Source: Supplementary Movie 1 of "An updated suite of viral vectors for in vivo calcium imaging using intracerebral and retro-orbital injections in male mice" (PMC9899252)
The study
The authors deliver genetically encoded calcium indicators to the mouse brain with PHP.eB AAV vectors, injected either into the bloodstream behind the eye (retro-orbital) or directly into cortex, and compare how the indicators perform under the microscope.

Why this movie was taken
It is part of the first screen of existing indicators given retro-orbitally. Neurons in primary visual cortex (V1) of an adult male mouse express jGCaMP8m, not soma-targeted, from a synapsin promoter (shown in grey, brighter when calcium rises). In vivo two-photon imaging at 920 nm through a cranial window; mice were awake, head-fixed and free to run on a wheel. Single panel. Acquisition was at 30.9 Hz and the video is averaged across 20 frames; there is no printed clock or scale bar. Depth (mostly about 150–200 µm in this study), weeks after injection, field size and whether visual stimuli were shown are not stated for this movie.

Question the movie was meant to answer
With this indicator delivered systemically, what signal can be seen from individual neurons and from the surrounding tissue, and does it change over time?

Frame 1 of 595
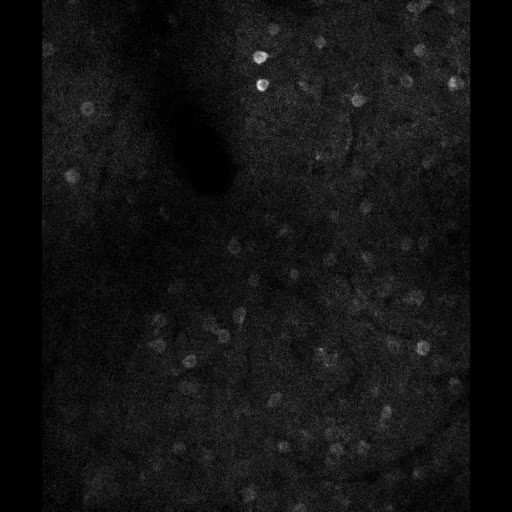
Neurons of the mouse visual cortex are carrying jGCaMP8m in their cytoplasm, and in this first frame most sit near a low calcium baseline. PHP.eB is known to cross from blood into brain through endothelial LY6A, and the synapsin promoter then restricts expression to neurons, both excitatory and inhibitory. When a neuron spikes, voltage-gated channels admit calcium, which binds the sensor and brightens it; pumps and buffers then clear the calcium. Because the sensor is not held in the soma, it also fills axons and dendrites, so the felt between cell bodies, the neuropil, should report pooled activity from many local and long-range processes.

Scattered somata show as faint rings, since the indicator is largely excluded from the nucleus, and the neuropil gives a weak, diffuse glow. Two neighbouring somata beside the large dark region, and a few others, are much brighter. They may be active, or may simply hold more indicator; one frame cannot separate these. The dark region is probably a large blood vessel or its shadow, as blood is unlabelled and absorbs light, and the thin dark curves are probably smaller vessels.

The movie will test whether individual neurons and neuropil brighten independently or together as the awake mouse's cortex changes activity.

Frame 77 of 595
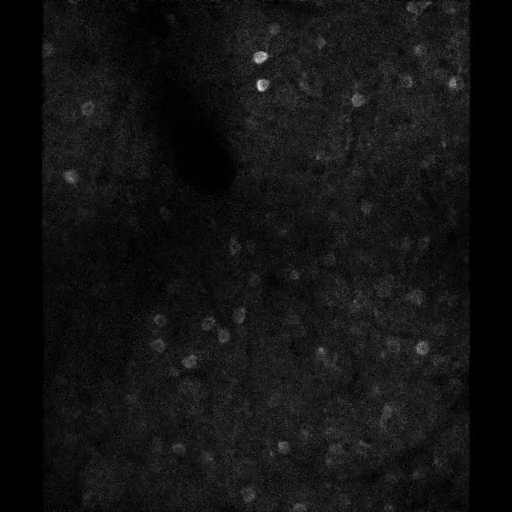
The cortex shows both shared and cell-by-cell activity here. The neuropil brightens by about 15% across the field between about frames 40 and 50, holds, then eases by the current frame, and many somata rise with it. A common rise of calcium in axons and dendrites, perhaps with arousal or movement, fits this best. The brain also shifted sideways over the same frames, since the borders of the aligned image move by about a pixel, so a focus change may add to the rise.

The clearest single-cell transient is in a neuron at the lower edge of the field, which nearly doubles in brightness by about frame 63 and is back to its starting level by 71. A neuron in the lowest group, touching a steadier soma, does the same around frame 73. Both fit bursts of spikes followed by calcium clearance. jGCaMP8m follows single spikes within a fraction of a second (PMC10060165), so averaging 20 frames will blunt or hide most brief events.

The two brightest somata stay bright throughout, which argues against a single transient. They probably hold more indicator, or fire steadily, as some interneurons do.

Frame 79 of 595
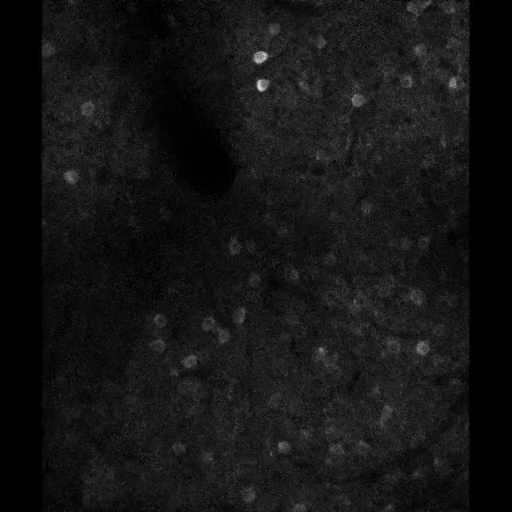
The cortex enters an abrupt shared rise. Over just these two frames the neuropil brightens by about 11%, beside the large vessel and in the distant lower field alike, while no single neuron stands out. Pooled calcium entry into axons and dendrites would do this. Stray light or a change in detector gain fits poorly: the large vessel stays black and the two brightest somata hardly change. They still look like cells with high indicator content or sustained calcium.

The tissue moves as well. The thin dark vessel below the bright upper neuron becomes sharper, a short process, probably a dendrite, stands out more near the field's edge, and the borders of the aligned image slip sideways. The animal has perhaps started to move. In other mice, running commonly shifts the imaging plane in visual cortex by up to 5 µm (PMC7318612), so focus may contribute to the rise without being its likely main cause.

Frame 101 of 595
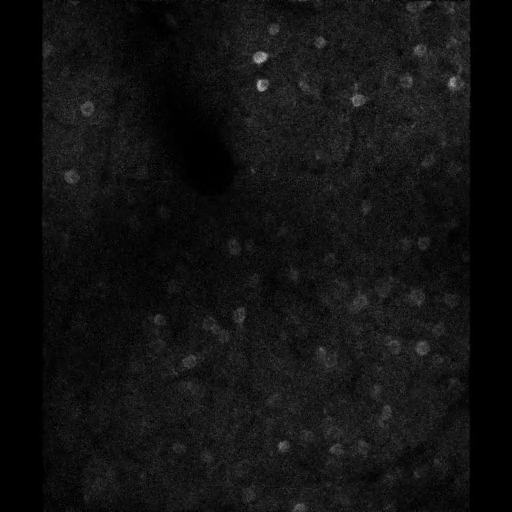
The shared rise peaks early in this interval and then drains away. The neuropil reaches about 20% above its frame-77 level near frame 82, with most patches across the field peaking within two frames of one another, and is back down by about frame 92. Neuropil activity in mouse V1 is known to be coherent over at least 200 µm (PMC5519560), so a common input such as arousal or self-motion is a reasonable guess, although neither was recorded here.

Some neurons join in. The neuron with the short process, a cell in the upper corner near the side edge, and a small soma with a curving process above the lowest group all peak around frames 84 to 86 and then fade, as expected if they fire with the surge and then clear calcium. The bright neuron near the side edge brightens later while a thin process, probably a dendrite, appears beside it.

The tissue has also changed plane. Some somata in the lower cluster fade and stay dim after the neuropil has recovered, and the thin vessel loses contrast. The lower cell of the bright pair dims by about a fifth, which fits defocus better than the end of a burst.

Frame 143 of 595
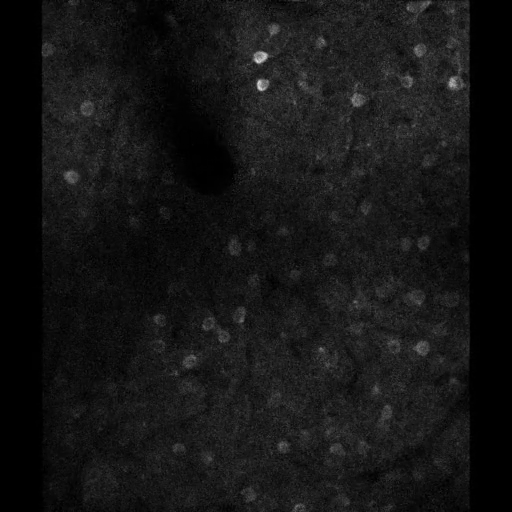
The cortex stays quiet for most of this interval and then starts another shared surge. From about frame 135 the neuropil climbs in every part of the field, reaching about 20% above its earlier level by the current frame and still rising. Many somata brighten more than the neuropil around them and very few dim, so firing probably rises across the population, as arousal or running could cause, though neither was recorded here.

The tissue's focus also changes. Two adjoining neurons in the lower cluster turn from blurred patches into separate rings with dark nuclei, and fine threads and puncta, probably dendrites and axons, stand out more in the upper neuropil. A change of plane could sharpen these, but it would not brighten almost every region together, and the sideways image movement is smaller than at the previous surge.

The neuron near the side edge stays bright throughout, which weakens the earlier suggestion of a brief burst there. One soma beside it brightens through the interval into a clear ring.

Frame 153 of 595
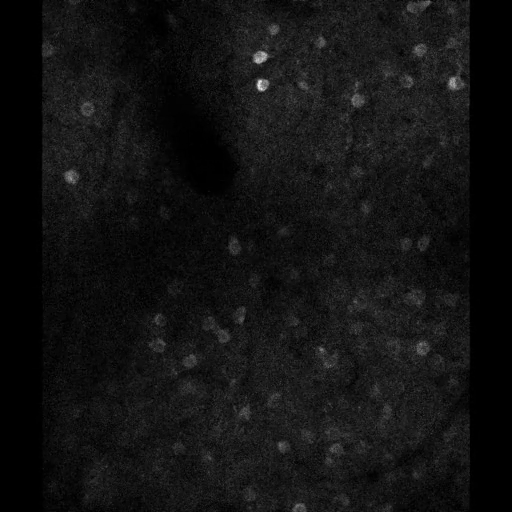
The shared surge crests near frame 146, about 23% above the quiet level, and most of it has drained away by the current frame. A rise and fall over about fifteen frames, together in every part of the field, fits pooled calcium entry and clearance in axons and dendrites.

One neuron below the lower cluster, almost invisible before, fills in around the crest, more than doubles in brightness by about frame 150 and is still bright now. Firing that outlasts the surge could do this, but so could a new focal plane, since other neurons change at the same time in opposite directions. One soma beside the bright ring-shaped neuron almost disappears, while a soma at the edge of the cluster brightens, and these states hold for the rest of the interval.

The brain has therefore probably shifted and become more active together, as an animal that moves would produce. The new plane seems to outlast the brightness, so the shift alone does not explain the surge. The bright pair beside the large vessel stays bright, again favouring high indicator content or sustained calcium.

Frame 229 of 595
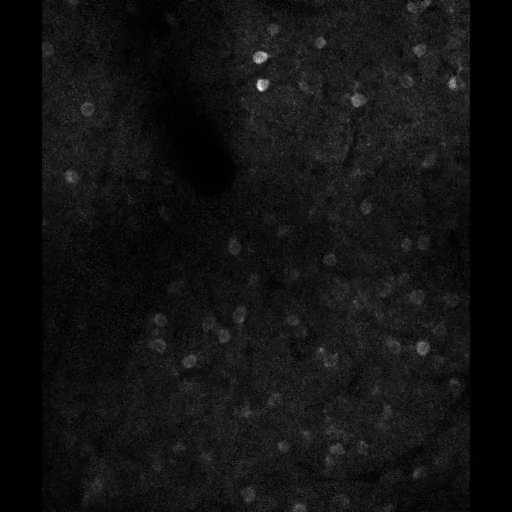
The cortex settles into a quieter spell. The neuropil sinks by about 11% to its low point near frame 193, then recovers by about frame 226. These swings are slow and field-wide, and no surge like the earlier ones interrupts them.

The tissue settles in focus during the first part of the interval and then keeps nearly the same plane. The thin vessel below the neuron with the short process regains a sharp outline and holds it, that neuron's soma becomes more angular, with stubs that are probably dendrite bases, and the neuron near the side edge shrinks to a narrow bright patch, as expected if the plane now cuts it off-centre.

The best candidate for single-cell activity is the lower neuron beside the bright ring-shaped cell. It brightens around frame 189, fades, and is bright again by the current frame, while its neighbour changes much less. Repeated calcium rises in one cell explain this better than defocus, so its earlier near-disappearance may have been partly calcium clearance. The pair beside the large vessel remains bright.

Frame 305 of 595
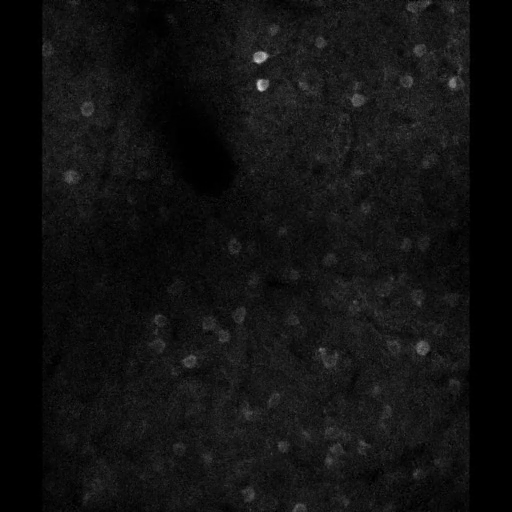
The cortex holds nearly the same focal plane here, so the changes in single neurons are more likely to be calcium. The upper of the two adjoining rings in the lower cluster brightens to a clear ring near frame 271 and fades again, while its partner changes much less. A mid-field soma brightens around frame 243 and again near 290, and the neuron beside the bright ring-shaped cell also rises and falls twice. The thin vessel keeps almost constant contrast throughout, which argues against a moving plane, although small focus changes cannot be excluded for cells this dim.

These rises last tens of frames, far longer than one jGCaMP8m response to a spike, so each probably reports a period of raised firing rather than one brief burst. Near the side edge, the soma next to the bright neuron also fills in to a clear ring and then eases.

The neuropil wavers by only about 5%, with shallow peaks near frames 267 and 287, and ends slightly dimmer. The bright pair holds its level, again favouring high indicator content or sustained calcium.

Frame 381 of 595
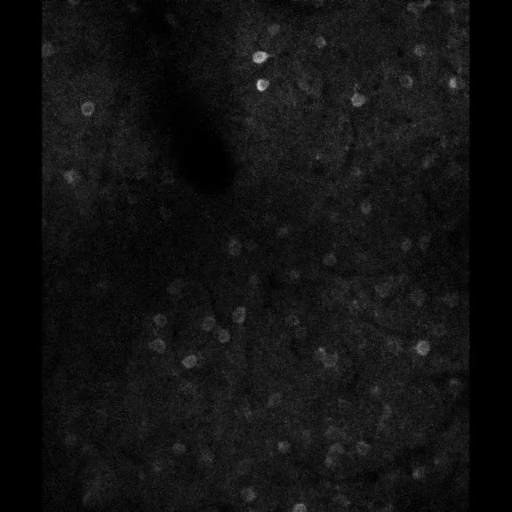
One neuron in the lowest group fires convincingly here. Its soma, touching a steadier cell, about doubles in brightness near frame 323 and is back down by frame 330, while the soma it touches stays visible and the focal plane hardly changes. That fits a bout of spikes followed by calcium clearance, and the same cell behaved this way around frame 73.

The neuropil swings gently around this event. It rises by several per cent to the same frame, falls to a field-wide low around frames 338 to 350, recovers to a second crest near 371 and then eases. Less calcium in axons and dendrites would produce the low, and so would more light absorbed by blood. Defocus is the weaker explanation, because the thin vessel is at its sharpest during the dip. The bright ring-shaped neuron weakens in the dip and rebounds later with the field.

The upper of the two adjoining rings rises again near frame 314 and the neuron beside the bright ring-shaped cell near 361, so activity stays scattered and cell by cell. The pair beside the large vessel stays bright.

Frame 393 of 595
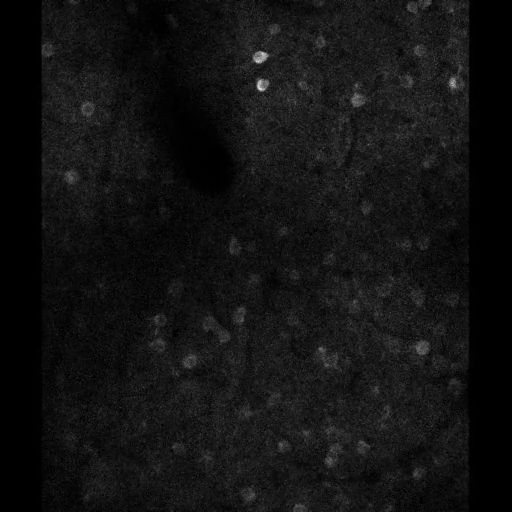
The neuron in the lowest group fires again. It brightens from about frame 385, peaks near 391 at nearly twice its resting level, and is fading by the current frame, while the soma it touches barely changes. This repeats its earlier rise and fall and fits another bout of spikes with calcium clearance.

In the last step the cortex also starts to brighten as a whole: the neuropil gains about 8% in two frames, in many regions at once, as if a new shared surge is beginning.

The tissue moves at nearly the same time. In the lower cluster, two separate rings with dark nuclei begin to bridge from about frame 388 and now form one elongated outline. Neurons do not fuse, so the plane has probably reached the edges of their somata, where overlapping cytoplasm or a dendrite base bridges them. The borders of the aligned image slip sideways too, and the neuron near the side edge broadens as its thin process, probably a dendrite, returns. The pair beside the large vessel stays bright.

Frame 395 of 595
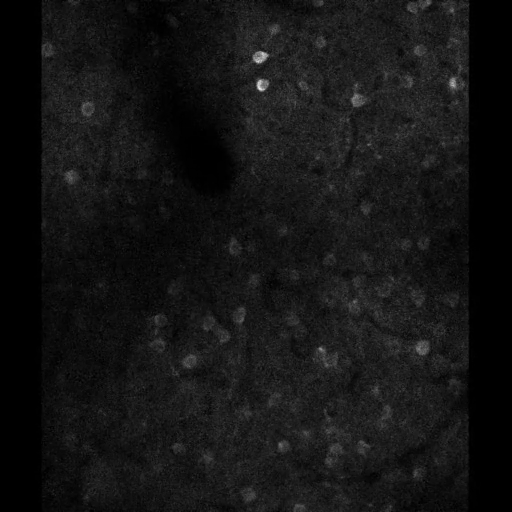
The cortex is now rising steeply in a shared surge. In these two frames the neuropil gains about another 10%, around the thin vessel, through the lower field and beyond the large vessel, so pooled calcium entry into many axons and dendrites is the likeliest cause. The bright pair beside the large vessel does not scale up in proportion, which argues against a change in gain.

The animal has probably moved, because the borders of the aligned image have slipped sideways since the surge began, and the plane is changing with it. In the lower cluster the two bridged somata are still joined, though the upper one looks rounder. Small puncta beside the thin vessel and a fine thread above the lowest group emerge; these are probably dendrites or axons, brightened by calcium, by focus or by both.

The neuron in the lowest group that peaked near frame 391 keeps fading even as the tissue around it brightens. Its calcium is therefore probably being cleared independently of the surge, although defocus may add to the loss.

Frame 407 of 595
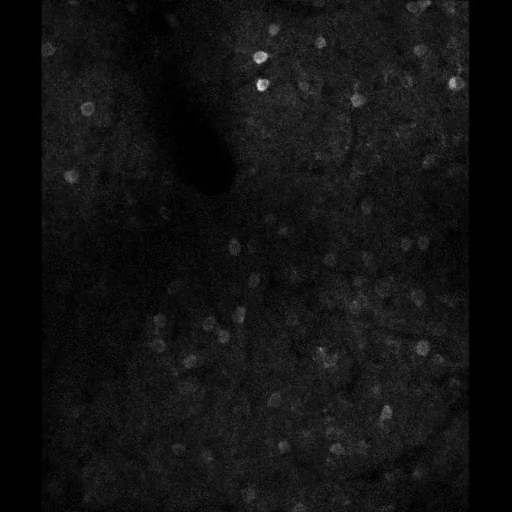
The shared surge peaks near frames 397 to 398, about 25% above its level at frame 391, and has fully drained by the current frame. Patches across the field crest within about two frames of each other, and about a third of the brighter somata rise above their surroundings while few dim, so much of the local population was probably active together.

A small soma above the lowest group, with a process curving around a dark spot, lights up at the crest and then almost disappears. It and its process did the same at the surge around frame 82, so it probably fires, or receives input, when the network does. The tapered neuron beside it brightens more slowly, to a peak near frame 405.

The tissue ends in a new focal plane. The two bridged somata in the lower cluster have separated again by about frame 403, the neuron near the side edge rounds out, and the upper cell of the bright pair loses its pointed edge. These changes outlast the brightness, so the new plane alone does not explain the surge, but it could account for part of the tapered neuron's gain.

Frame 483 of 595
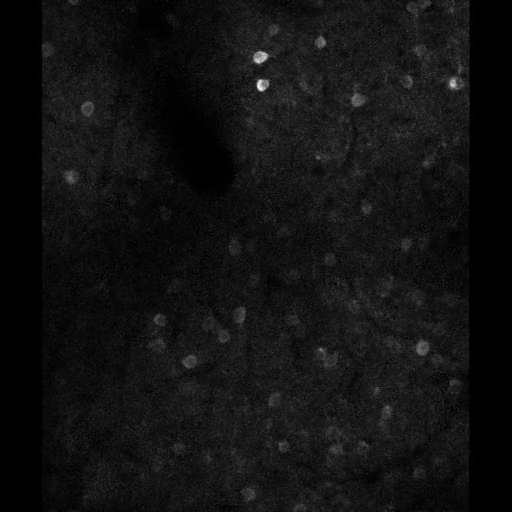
Two neurons near the thin vessel give the best candidate calcium signals here, though the cortex is also still drifting through the focal plane. One, previously just a small spot beside the vessel, fills into a soma about a third of the way through, then shrinks back to the spot; another, toward the side edge, brightens with it and fades more slowly. Firing followed by calcium clearance could explain both. However, the unlabelled vessel blurs at the first peak and then sharpens, so brief refocusing is equally plausible.

More lasting changes favour a new plane. The upper cell of the bright pair regains its pointed edge, probably a dendrite base, while a soma below the vessel and one of two adjoining rings fade. The side-edge neuron narrows to a bright patch again.

The tapered lower neuron dims early and only partly recovers, weakening the idea of sustained firing there. The neuropil shows no shared surge.

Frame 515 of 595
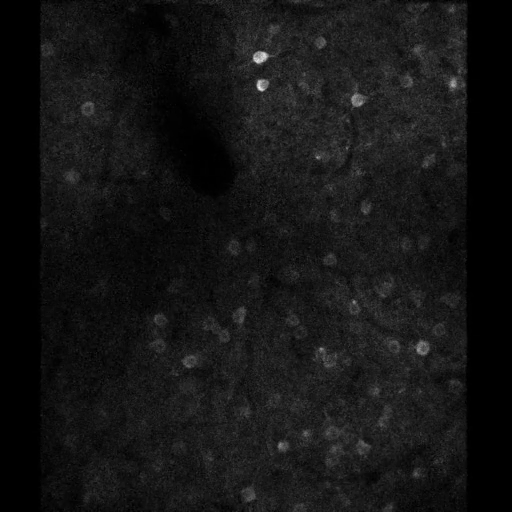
The cortex is quiet for most of this interval, then breaks into a fast shared surge. From frame 512 the neuropil climbs by about 20% in three to four frames, not only around the thin vessel but in the lower field as well, with less change so far in the tissue beyond the large vessel. Pooled calcium entry into axons and dendrites fits this, as in the surges around frames 82, 146 and 397.

The brain moves more than at any earlier surge. The borders of the aligned image slip by up to about three pixels, and neurons change in both directions: several lower cells emerge as rings, including one next to the bright ring-shaped cell, while the tapered neuron breaks into faint patches. The animal has probably started to move, and arousal and displacement would then arrive together.

The neuron with the short process brightens and shows stubs, probably dendrite bases, and the small spot beside the thin vessel gains a faint soma, then mostly loses it. The upper cell of the bright pair extends a fine process and begins to brighten, which calcium entry or better focus could explain.

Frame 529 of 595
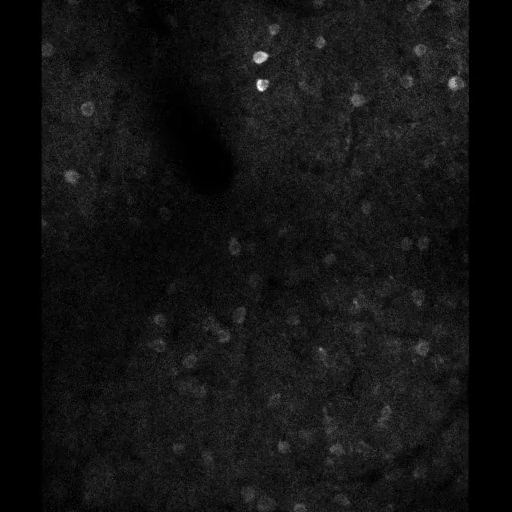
A shared surge crests and one neuron fires strongly within it. The neuropil peaks near frame 517, about 25% above its quiet level, pauses on a shoulder around frames 522 to 526 and is falling by the current frame. The tissue beyond the large vessel crests later, near the shoulder, so the surge is not perfectly synchronous this time.

In the lowest group, the neuron that fired near frames 73, 323 and 391 gives its largest transient. It about triples in brightness by frame 520 and is almost back to baseline now, while the soma touching it stays visible. Bursts of spikes followed by calcium clearance fit this well. The upper cell of the bright pair also rises by about a quarter near frame 517 and then eases, so it can brighten beyond its steady level.

The cortex changes plane over the same frames. The neuron with the short process dims, the bright ring-shaped neuron fades as its nucleus blurs, and the side-edge neuron rounds into a full soma. Refocusing may therefore add to some cells' changes, including the bright pair's, but it would not readily repeat the lowest-group neuron's brief rise and fall.

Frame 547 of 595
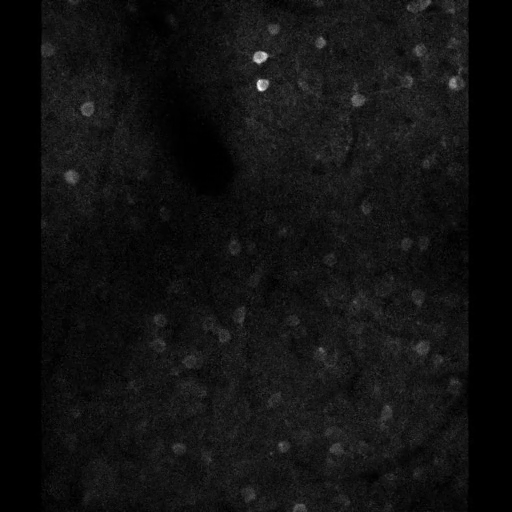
The cortex relaxes from the surge, and the neuropil falls by a further 8% or so as calcium in axons and dendrites presumably clears. One neuron below the lower cluster, well apart from the lowest group, goes the other way. It brightens from about frame 530, reaches clearly more than its resting level near 537 and is fading by the current frame, while a small soma beside it changes little. That is a good candidate for a bout of firing followed by clearance, as its shape does not change.

Other changes look more like the tissue settling in its new plane. Near the lowest group a narrow process, probably a dendrite, fades early, another soma emerges near the side edge and stays, and the elongated neuron becomes more compact. The bright ring-shaped neuron stays dim with an indistinct nucleus, as expected if the plane grazes its cytoplasm.

A fine thread, probably a dendrite or axon, now runs between the neuron with the short process and a soma toward the side edge. It does not show that the two are synaptically connected. The bright pair stays bright.

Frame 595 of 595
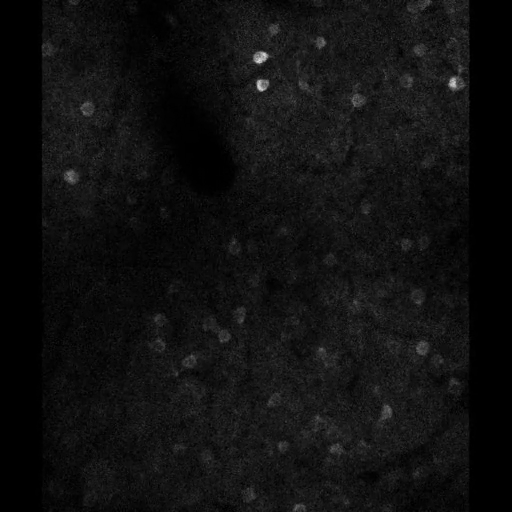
The cortex ends the movie without another large surge. The neuropil sinks by about 8% to its lowest level, interrupted only by two shallow rises near frames 561 and 576. Quieter axons and dendrites could explain this, and so could bleaching, because the quiet level has crept down since the start.

The elongated neuron above the lowest group brightens gradually and regains its tapered tail, and the side-edge neuron ends at its brightest, with a ring-shaped soma in the lower cluster sharpening beside a thin process. These slow, lasting changes fit cytoplasm and dendrite bases returning to focus, although sustained calcium could add to them. One soma in the lowest group fades early and stays faint, which could be clearance or defocus. The fine thread and the vessel near the neuron with the short process fade, as expected from defocus.

Over the whole movie, jGCaMP8m delivered through the blood resolves many individual somata, but the most regular signal is a neuropil glow that surges across the field, usually as the brain shifts. Single-cell transients are fewer, with one lowest-group neuron firing repeatedly.

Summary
Cortical neurons turn spiking into fluorescence here: spikes admit calcium, jGCaMP8m binds it and brightens, and clearance dims it again. The indicator fills cytoplasm, so somata appear as rings around dark nuclei within a weak neuropil glow. There is no clock. If each video frame averages 20 separate acquisitions, 595 frames span about 6.4 minutes; a running average advanced by one acquisition per frame (19 seconds) is ruled out, because signals rise within five or six frames.

The main event repeats. Neuropil across the field surges by 15–25% around frames 50, 82, 146, 397 and 517; the last four mostly rise within about ten frames and largely drain within ten to twenty. The brain shifts at the same times, since the borders of the aligned image move, by less than a pixel at 146 and up to three at 517. Between about 175 and 380 the plane is nearly steady. Single neurons also fire: a lower-edge neuron near 63, one lowest-group neuron near 73, 323, 391 and 520, and a neuron below the lower cluster near 537. Adjoining rings join from about 388 and separate by about 403 as focus changes.

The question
Largely answered. Individual neurons are clearly resolved after systemic delivery, with brightness varying widely between cells, and neuropil is weaker and diffuse. Both change over time. Neuropil signals are shared: patches crest within a few frames of one another, and stay correlated, more weakly, outside the surges. Somatic transients are fewer but convincing when brief, isolated and in a steady plane, as near 323. The surges are best read as pooled activity. The vessel stays black and the brightest somata do not scale up in proportion, so stray light and gain are unlikely, and brightness returns to baseline while the new focal plane persists. Transient defocus may still contribute. Averaging would hide most brief events, and this movie alone cannot rank indicators or delivery routes.

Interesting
First, surges and brain shifts coincide. Running commonly moves the imaging plane in V1 by up to 5 µm (PMC7318612) and changes V1 activity in a way that depends on visual context (PMC5030095), so arousal or running could drive both. I am confident of the coincidence, not the cause. The study's soma-targeted retro-orbital movie also has a field-wide surge of about 25%, so this is not peculiar to the untargeted sensor. Wheel and pupil records, with labelled plasma to track depth, would test it.

Second, one lowest-group neuron fires four times, near 73 and 391 shortly before surges, at 323 with a small neuropil crest, and at 520 within a surge. It may follow the same state change, but four events are too few to say. Unaveraged imaging over many surges could test its timing.

Third, the bright pair beside the large vessel stays bright throughout, within about 20–30%, with the upper cell rising by about a quarter near 517. High vector uptake or tonic firing could explain this. Cell-attached recording, a calcium-insensitive marker and later interneuron staining would separate these.

